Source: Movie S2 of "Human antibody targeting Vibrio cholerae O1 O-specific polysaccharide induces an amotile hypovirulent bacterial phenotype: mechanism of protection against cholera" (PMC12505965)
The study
The authors expose V. cholerae to a human monoclonal antibody (IgG1) that binds the O-specific polysaccharide (OSP) of its lipopolysaccharide, and test what this does to the bacterium. V. cholerae has a single polar flagellum, sheathed by an extension of the outer membrane, so both cell body and flagellum carry OSP.

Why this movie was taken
It is high-speed, two-colour epifluorescence video of individual bacteria in liquid medium with a high concentration of anti-OSP antibody (exact value not given in the main text); a companion movie uses a very low concentration. The strain is a C6706 derivative, MA042, lacking cheY3. It makes mScarlet-I (cell body, shown red/orange), and its flagellins carry added cysteines labelled with Alexa Fluor 488 maleimide (flagellum, shown green). Both colours were recorded simultaneously with an image splitter and appear overlaid in one panel. Scale bar 5 µm; the frame interval is not stated and no clock is printed.

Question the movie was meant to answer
With a high concentration of anti-OSP antibody present, how do the cell body and flagellum move, and how are they placed relative to each other and to the surface?

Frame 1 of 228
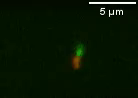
A single Vibrio cholerae cell sits here with its flagellum projecting from one pole, roughly in line with the body, so at this instant most of the visible filament is not folded along the cell's side. mScarlet-I fills a body about 1.5 µm long, and the labelled flagellin extends about the same distance beyond it. Vibrio filaments are usually longer than that, so this one is probably tilted out of focus, foreshortened, or blurred by rotation.

Normally, a sodium-driven motor at the pole turns the helical filament, which pushes the cell forward while the body counter-rotates. CheY3 is the response regulator that makes this motor switch direction; without it, cells are known to swim smoothly with few reversals, so a change in movement here should not be ordinary chemotactic switching.

The antibody targets OSP, which coats both the body and the flagellar sheath. Each IgG1 has two binding arms, so it could link sheath to body, sheath to itself, or one cell to another. No neighbour is in view, so this cell is not part of a clump. One frame cannot show whether the motor is turning, or whether the cell is swimming, drifting or held at the surface; the coming frames test that.

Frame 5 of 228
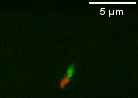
The cell is swimming body-first with its flagellum trailing, the usual pusher arrangement for Vibrio. Over four frame steps, body and filament travel together about 2.5 µm, roughly along the cell's long axis and with no reversal. Movement led by the body suggests a motor that is still turning and producing thrust, although flow carrying an aligned cell is not fully excluded. The antibody has therefore not anchored this cell or visibly bound the filament along its side.

The mScarlet-I body changes from a blurred rod to a sharp comma as it swings obliquely. The cell probably moved into the focal plane and rolled, bringing its natural curvature into view; counter-rotation of the body would do this, but no full turn is resolved. The steps shorten from about 0.8 to 0.5 µm, which could mean real slowing, perhaps from antibody drag or a nearby surface, or just movement out of the image plane.

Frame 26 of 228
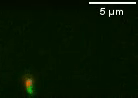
The cell makes a tight turn and then resumes swimming body-first. The body's heading swings by roughly 130° within a few micrometres, always in the same sense, with the flagellum behind it. Turning back partly against its first direction makes passive carriage by steady flow unlikely, so the motor is probably still delivering thrust.

Progress is uneven: the cell slows through the turn, then body and filament shift by less than about 0.3 µm from frame 17 to 23, before the body leaps about 1.2 µm in three frames. Part of the cell lies outside the field during the pause, so movement there may be missed. This cell is not firmly tethered, although a brief contact with the surface or a short loss of thrust could explain the pause.

The mScarlet-I body is blurred during the pause while the flagellum stays sharper; the body then brightens as it moves off, and the two signals partly overlap. Tilt through the focal plane would do this, although antibody drawing the flagellum toward the body could look similar. In other work, V. cholerae turns sharply by flicks that follow a reversal (PMC8478464); with no backward run seen and no CheY3, that is a poor explanation here. A bent hook or uneven antibody cross-linking is possible.

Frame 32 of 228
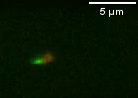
The cell keeps swimming without another stall, so its motor is probably still delivering thrust despite the antibody. Body leading, it covers nearly 4 µm in six frames at roughly 0.5 to 0.7 µm per frame, and its heading curves smoothly through another 90° or so, in the same sense as the earlier turn. A sustained one-way curve suggests a lasting asymmetry in thrust or drag, or a nearby surface, rather than random turns. Whatever caused the earlier pause was temporary and did not anchor the cell.

The flagellin signal stays behind the body but repeatedly changes its angle: it kinks to one side, swings across, lines up, goes oblique again and realigns. A rotating filament whose thrust is slightly off-axis could cause both this wobble and the curved path, although full rotations are not resolved.

The filament remains only about 1 µm long as the cell reorients, making foreshortening alone less convincing. Antibody might hold part of it folded or tethered near the pole, but breakage or defocus is also possible. The separate trailing signal argues against complete wrapping along the body.

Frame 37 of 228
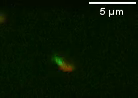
The cell keeps swimming body-first, covering a little over 2 µm, so high antibody has still not stopped or anchored it. It slows to roughly 0.3 to 0.4 µm per frame, then recovers to nearly 0.7 µm as its heading bends by about 50°, again in the same sense. The body looks short and blurred while slow, then lengthens as it speeds up. Part of the slowdown is therefore probably tilt out of the image plane, although briefly weaker thrust or drag near a surface remains possible.

The filament stays behind the body but swings from one side of its axis to the other and ends at an angle to it. This fits off-axis thrust from a turning filament steering the cell, with rotation still unresolved. The flagellin signal stays near 1 µm even when the body lengthens, modestly favouring a folded or shortened filament over tilt alone.

A blurred object carrying both signals, probably a second cell, appears several micrometres away, too far for antibody to be linking the two.

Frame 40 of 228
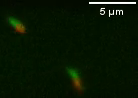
The object that appeared earlier is clearly a second V. cholerae, and both cells swim body-first with the flagellum behind, so antibody has stopped neither. The newcomer moves nearly 0.9 µm per frame. The first cell speeds up from about 0.5 to over 0.8 µm per frame while its path curves more steeply away from the newcomer's. These different headings argue against shared flow and fit two separately turning motors. The cells remain more than 8 µm apart, so they are not cross-linked.

The first cell's body swings by roughly 45° in one frame, then the filament gradually lines up behind it. Such a fast change in the body–filament angle suggests a flexible hook and off-axis thrust, with no rigid antibody lock between them.

The second cell's flagellin signal is also compact, about 1 µm long, and oblique to a short-looking body. Chance breakage in one cell is now less likely. Antibody folding each sheathed filament near its pole could explain both, but so could rotation blur or a dim distal filament; the low-antibody movie would help separate these.

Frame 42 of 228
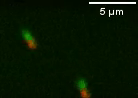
Both cells keep swimming body-first, so their motors are probably still driving them despite the antibody. The newcomer covers about 2 µm in two frames, at roughly 1 µm per frame, its fastest so far. The first cell, now nearing the edge of the field, is slower: its filament advances about 0.9 and then 0.6 µm. Neither cell is held at the surface, and a gap of well over 7 µm rules out cross-linking between them.

The newcomer's body and filament turn together by about 20° and stay nearly aligned, while in the first cell the filament goes oblique to the body again. Such flexing fits a compliant hook rather than a rigid antibody bridge.

The two headings are now nearly parallel, so my earlier argument from different headings does not apply here. The unequal speeds and the first cell's earlier turns still favour self-propulsion over uniform flow. Both flagellin signals remain compact, leaving folding, blur and a dim distal filament unresolved.

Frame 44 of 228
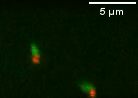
Both cells keep swimming body-first, so their motors are probably still turning despite the antibody, but they now behave very differently. The newcomer holds a steady 0.8 to 0.9 µm per frame, its axis turning by roughly 20°. The first cell slows to about 0.2 to 0.4 µm per frame at its filament and veers off its previous line. This is also a change of turning sense: since frame 1 it had curved one way through roughly 300°, and it now begins to bend the other way. Unequal speeds and diverging headings again argue against shared flow.

In the first cell, the flagellin signal spreads out obliquely behind the pole while the body swings the other way and looks short and sharp, leaving a wide angle between them. A bending hook with off-axis thrust could cause both the turn and the loss of forward speed. Tilt or brief surface contact is also possible, and part of the body is cut off at the field edge.

The newcomer's body shortens while its filament remains about 1.2 µm long, so they need not be collinear in depth. Neither filament lies wrapped along its body, and the cells remain separate.

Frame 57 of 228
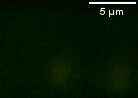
Both cells keep moving but go out of focus within a few frames of each other and loop back, so neither is anchored where it was imaged. The newcomer keeps about 0.9 µm per frame as both its signals spread and dim. The first cell moves only about 0.2 to 0.4 µm per frame and pivots, flagellum behind, before it blurs. Their blur then stays closely matched, so a change of focus, or both cells staying near one level, is as likely as two cells diving independently.

By frame 57 both faint signals head back into the field, assuming the cells kept their identities while partly hidden at its edge. The mScarlet-I haze leads the flagellin haze, so these are body-first U-turns, not motor reversals, as expected without CheY3. The newcomer curved one way until about frame 46 but makes this U-turn in the opposite sense, as the first cell began to do slightly earlier. Focus alone cannot reverse a path's curvature. In other work, forward-swimming V. cholerae curve consistently to one side along a surface (PMC8478464), so the change suggests an altered relation to a surface or a looping path in depth; shared flow could add to it.

The newcomer returns about twice as fast, favouring self-propulsion. Defocus now hides filament shape, leaving antibody folding untested.

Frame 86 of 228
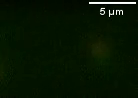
The other cell, presumably the first, stops swimming in the image plane while the newcomer swims on. It advances body-first at about 0.4 µm per frame until about frame 62, then loses that advance within two or three frames. Afterwards it shifts only about 0.1 µm per frame, mostly sideways, with the flagellin haze still on one side of the body haze. That is drift across its own axis, not slow body-first creep, so forward thrust has probably failed, although swimming in depth is not excluded. Antibody cross-linking the sheath could do this, as could a motor stopping for another reason.

The faster cell completes a loop by about frame 73, roughly 5 µm across at about 0.9 µm per frame, mScarlet-I leading and flagellin trailing. It starts a second loop in the same sense, reaches the field edge by frame 81 and is still at the edge at frame 86. One-way thrust, rather than motor reversal, explains these turns; off-axis thrust, drag near a surface or antibody bending the filament could curve them.

Both hazes dim together until about frame 79, and the slower one brightens by frame 86. Such matched fading suggests a change of focus more than independent dives. Their unequal motion argues against shared flow as the newcomer's propulsion, and defocus still hides any filament folding.

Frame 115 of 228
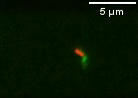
The slower cell comes back into focus but barely advances, so it now shows little or no forward thrust. Its mScarlet-I body sharpens by frame 91 and the flagellum mostly after frame 101, so body and flagellum lay at different depths and then levelled out. The faster cell sharpens over the same frames, so refocusing could explain the return as well as an approach toward a surface. After frame 91 it shifts only about 0.06 µm per frame, even with both parts sharp, so swimming in depth no longer explains its slowness. The shift is largely sideways to the body, as it was while the cell was blurred, which fits a non-swimming cell carried by drift; nothing shows that it has settled on a surface.

The filament, no longer swinging from side to side, stays bent to the same side by roughly 40 to 80°. Antibody holding the sheath near the pole could cause this; so could a stalled motor, or rotation unresolved at this sampling.

The faster cell, presumably the newcomer, leaves body-first at about 1 µm per frame by frame 96, so cells exposed to the same antibody do not lose propulsion together.

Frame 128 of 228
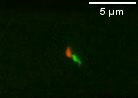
The slower cell is not fixed in place: it drifts about 1.1 µm in 13 frames, most of it before frame 124, and then appears to roll. It moves broadly in the direction in which it was already drifting, partly across its axis and about ten times slower than the faster cell swam, so this need not be propulsion.

The bend between body and filament switches sides, so the filament is not permanently held to one side. From frame 121 to 128 the body swings by roughly 45° while the flagellum swings the opposite way. At frame 124 the body looks short and nearly in line with the filament, then emerges as a comma while the filament becomes sharper. A bent cell rolling as one unit would produce this sequence, with the bend passing through depth, and random thermal rotation of a stopped cell could drive the roll. Antibody bridges locking the filament near the pole would still allow that; a flexing hook with weak motor torque is the alternative. The filament still projects from the pole, rather than wrapping the body.

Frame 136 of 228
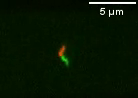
The slow cell keeps drifting sideways while it rotates, and little of its movement is forward thrust. The flagellated pole moves about 1.1 µm in eight frames, while the free pole shifts less than half as far. The whole cell drifts about 0.1 µm per frame in much the same direction as before; that drift plus a turn about the cell's own middle accounts for the nearly still free pole, so no contact there is needed.

Body and filament now rotate the same way, by roughly 35° and 10 to 20°, unlike the opposite swings before, and the bend between them widens. A rigid joint rotating purely in the plane would keep that angle, so the hook is flexing or the bent cell is still rolling; antibody locking near the pole remains unproven.

The flagellin signal looks like a short, kinked thread about 1 µm long, narrower than the smooth trailing signal seen while this cell swam. That fits slow or stalled rotation, perhaps because antibody links parts of the sheath, although a short exposure or sharper focus could contribute. The filament still lies off the pole, not along the body.

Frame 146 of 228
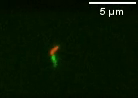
The slow cell rotates and then slides as one unit, with no sign of a lasting pivot. Up to about frame 139 the free pole stays almost still while the flagellated pole swings; afterwards both poles shift together, and the flagellated pole covers about 1 µm in ten frames. It leads obliquely, the opposite of thrust-driven body-first swimming, while the cell as a whole keeps drifting in the direction it had before it turned. Passive drift of a cell that has stopped swimming therefore fits best; loose sliding along a surface is also possible, but no surface is visible.

Body and filament rotate the same way by about 20°, keeping a nearly steady bend. That modestly favours a stiff joint, which antibody bridges near the pole could produce, though a hook under little torque would also look stable.

The flagellin thread stays compact and off the pole, but its kink shifts and nearly straightens. The helix may therefore still be turning or flexing, or simply rolling with the cell, making complete motor stall less certain.

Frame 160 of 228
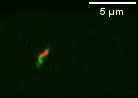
The slow cell keeps drifting with its flagellated pole leading obliquely, but its body now seems to roll separately from its filament. Both poles shift together by about 1.0 to 1.1 µm in 14 frames, so nothing pins either pole. Drift or loose sliding still fits better than body-first thrust.

The comma's curve reverses after about frame 153, as a half-roll about the long axis would do, yet the filament stays on the same side. A rigidly bent cell rolling about that axis would have carried the filament across, and the bend also narrows by at least 15°. This weakens my earlier stiff-joint reading: the hook or motor probably still permits relative rotation, either passively or as slow motor-driven counter-rotation, although such small curvature is near the resolution limit.

By frame 158 the flagellin signal gathers into a bright knot near the pole with a dim tail beyond. Antibody could be bunching the sheathed filament, but tilt or a slowly turning helix could look the same.

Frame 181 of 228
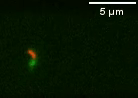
The slow cell turns about its flagellated end with no clear forward thrust, so nothing holds it in a fixed orientation. Over 21 frames the free pole sweeps about 2.1 µm, while the flagellated pole moves only about 0.6 µm. Earlier the free pole was the quieter one; the cell's middle again drifts, by about 1.3 µm, much as before, so rotation added to drift explains both cases without a contact point.

The body swings by roughly 90°, but the filament moves back and forth through only about 30° and ends near its original direction. The bend therefore passes near alignment around frames 167 to 171 and reappears on the other side. The body looks short and broad midway, then re-emerges as a clear comma. A bent cell rolling through depth fits this, as around frame 124, and random rotation of a stopped cell could produce it. Antibody bridges could hold such a bend, but a flexing hook or slow motor-driven counter-rotation could also produce the swing.

The flagellin knot with its dim tail persists off the pole through this reorientation. Tilt alone is now less convincing and antibody bunching somewhat more likely, although a turning helix remains possible.

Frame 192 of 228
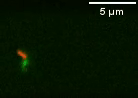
The slow cell briefly moves body-first, but this does not show renewed thrust. Until about frame 187 it slips about 0.6 µm, mostly sideways and slightly back toward its flagellum. Then both poles advance roughly along the body axis with the free pole leading, at about 0.15 µm per frame, still several times slower than the faster cell. About half of that is the drift already present, and five frames of thermal jitter added to it could supply the rest, so weak motor thrust is possible but not required.

The body swings by roughly 25° around frames 187 to 190, but the bend stays on one side, at about 60°. That limited flexing fits antibody restraint near the pole, or a hook under low torque.

The flagellin knot opens into a short oblique thread, spreads into haze while the body stays sharp, then narrows again. The filament is therefore moving or tilting independently, perhaps rotating, so my earlier leaning toward a fixed antibody bunch is weakened. It remains compact and off the pole.

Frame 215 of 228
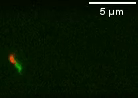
The slow cell does not sustain its body-first movement, so drift remains the simpler reading. Until about frame 203 both poles slip together by about 0.9 µm, free pole ahead but obliquely to the body axis. The sideways drift then nearly stops, and the cell shifts more slowly back toward the flagellum's side, the flagellated pole by about 0.6 µm. A swimming cell would not be expected to move toward its own flagellum without reversing its motor, and these cells lack CheY3.

Body and filament at first rotate together, holding a bend near 30 to 40° from frames 200 to 207. The body then swings back by roughly 45° while the filament barely changes direction, bringing them nearly into line. The comma's curve also appears to reverse, which suggests a roll, although that is close to the resolution limit. A bent cell rolling through depth could contribute, but the steady filament favours a flexing hook over rigid antibody bridges.

The flagellin haze sharpens into a compact, slightly kinked thread about 1 µm long. Slow or intermittent rotation, or tilting into focus, would do this. Antibody could still be bunching the sheathed filament, but has not wrapped it along the body.

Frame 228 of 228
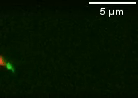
The slow cell ends the movie still unanchored and slipping obliquely, free pole ahead and flagellum behind. Until frame 221 the filament barely moves, while the body shifts about 0.4 µm and pivots. Both parts then travel together at about 0.13 µm per frame until the body is partly out of the field. The path is about 60° off the body axis and returns to the direction of the earlier drift, so passive carriage fits better than thrust; loose sliding remains possible.

The body–filament bend widens from near alignment to roughly 50°, so the hook is flexing or a bent cell is rolling. The flagellin thread first kinks sharply, then by frame 224 gathers into the knot with a dim tail seen earlier. Its return favours a kinked or antibody-folded filament turning through depth over a permanently tight bunch; slow helix rotation could look the same.

At this antibody concentration, neither cell showed lasting anchoring or a filament wrapped along its body. One lost its forward swimming and the other did not, and the movie does not show why.

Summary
V. cholerae swims when its polar motor turns the sheathed flagellum, pushing the body ahead. OSP coats body and sheath, so bivalent IgG1 could link them, or link sheath to itself. No clock is printed, so times are frame numbers.

From frames 1 to 44, one cell and then a second swim body-first, flagellum trailing, at roughly 0.3 to 1 µm per frame with a pause in the first. The first curves one way through about 300°. From about frame 42 to 50 both cells begin to curve the opposite way, still body-first, and blur; their blur stays matched until about frame 79, suggesting a focus change or a shared level. The newcomer loops at about 0.9 µm per frame and leaves after frame 96. The other, presumably the first, stops advancing around frames 62 to 64. It then drifts at about 0.07 µm per frame, largely irrespective of its heading, while turning and rolling until frame 228. Once this drift is removed, its displacement grows roughly as random motion does, and its turning relative to its jitter is close to that of a free rod about 2 µm long. It therefore behaves like a stopped, suspended cell. Its flagellin signal stays about 1 µm long, alternating between kinked thread and knot with a dim tail, with a changing angle to the body.

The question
The movie answers this largely. A cell that was presumably swimming earlier loses propulsion while another swims on. Body and flagellum move together, the flagellum off one pole: behind the body during swimming (frames 1–44), and bent to either side after the stop (frames 101–228). Neither filament is seen wrapped along its body, and the cells do not link to each other. Both poles of the stopped cell move and it turns freely, so attachment to a surface does not explain the stop, although the surface is not visible. The low-antibody movie agrees: a circled, stopped cell drifts and turns in the same way while a blurred spot nearby stays put and other cells swim past. Antibody tethering within the compact flagellar signal is possible but unproven. In other work, whole anti-OSP IgG stopped motility, its Fab fragments did not, and electron microscopy showed flagellar tethering (PMC7683404). Two cells and no antibody-free control prevent attributing this stop to antibody.

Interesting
First, one cell stops abruptly under antibody that leaves its neighbour swimming. Uneven binding, a cross-link forming by chance, or motor failure could cause this. Confidence is high that forward advance stops, moderate that it is the first cell, and low for the cause. Track many cells with labelled antibody, and compare with Fab.

Second, the flagellin signal stays near 1 µm and, after the stop, resolves into kinks and a knot (frames 136, 160, 228), as a slowly turning or stalled filament would. Antibody may fold the sheathed filament, but swimming cells in the low-antibody movie also show compact signals, roughly 1 to 1.6 µm, so shortness alone is not evidence of high antibody. Compare filament length without antibody, and by cryo-electron tomography.

Third, both cells reverse their turning sense without reversing the motor (frames 42–50). A change in relation to a surface, or a looping path in depth, could do this. Confidence is high for the reversal of curvature and low for its cause. Track cells in three dimensions near and far from surfaces across antibody doses.

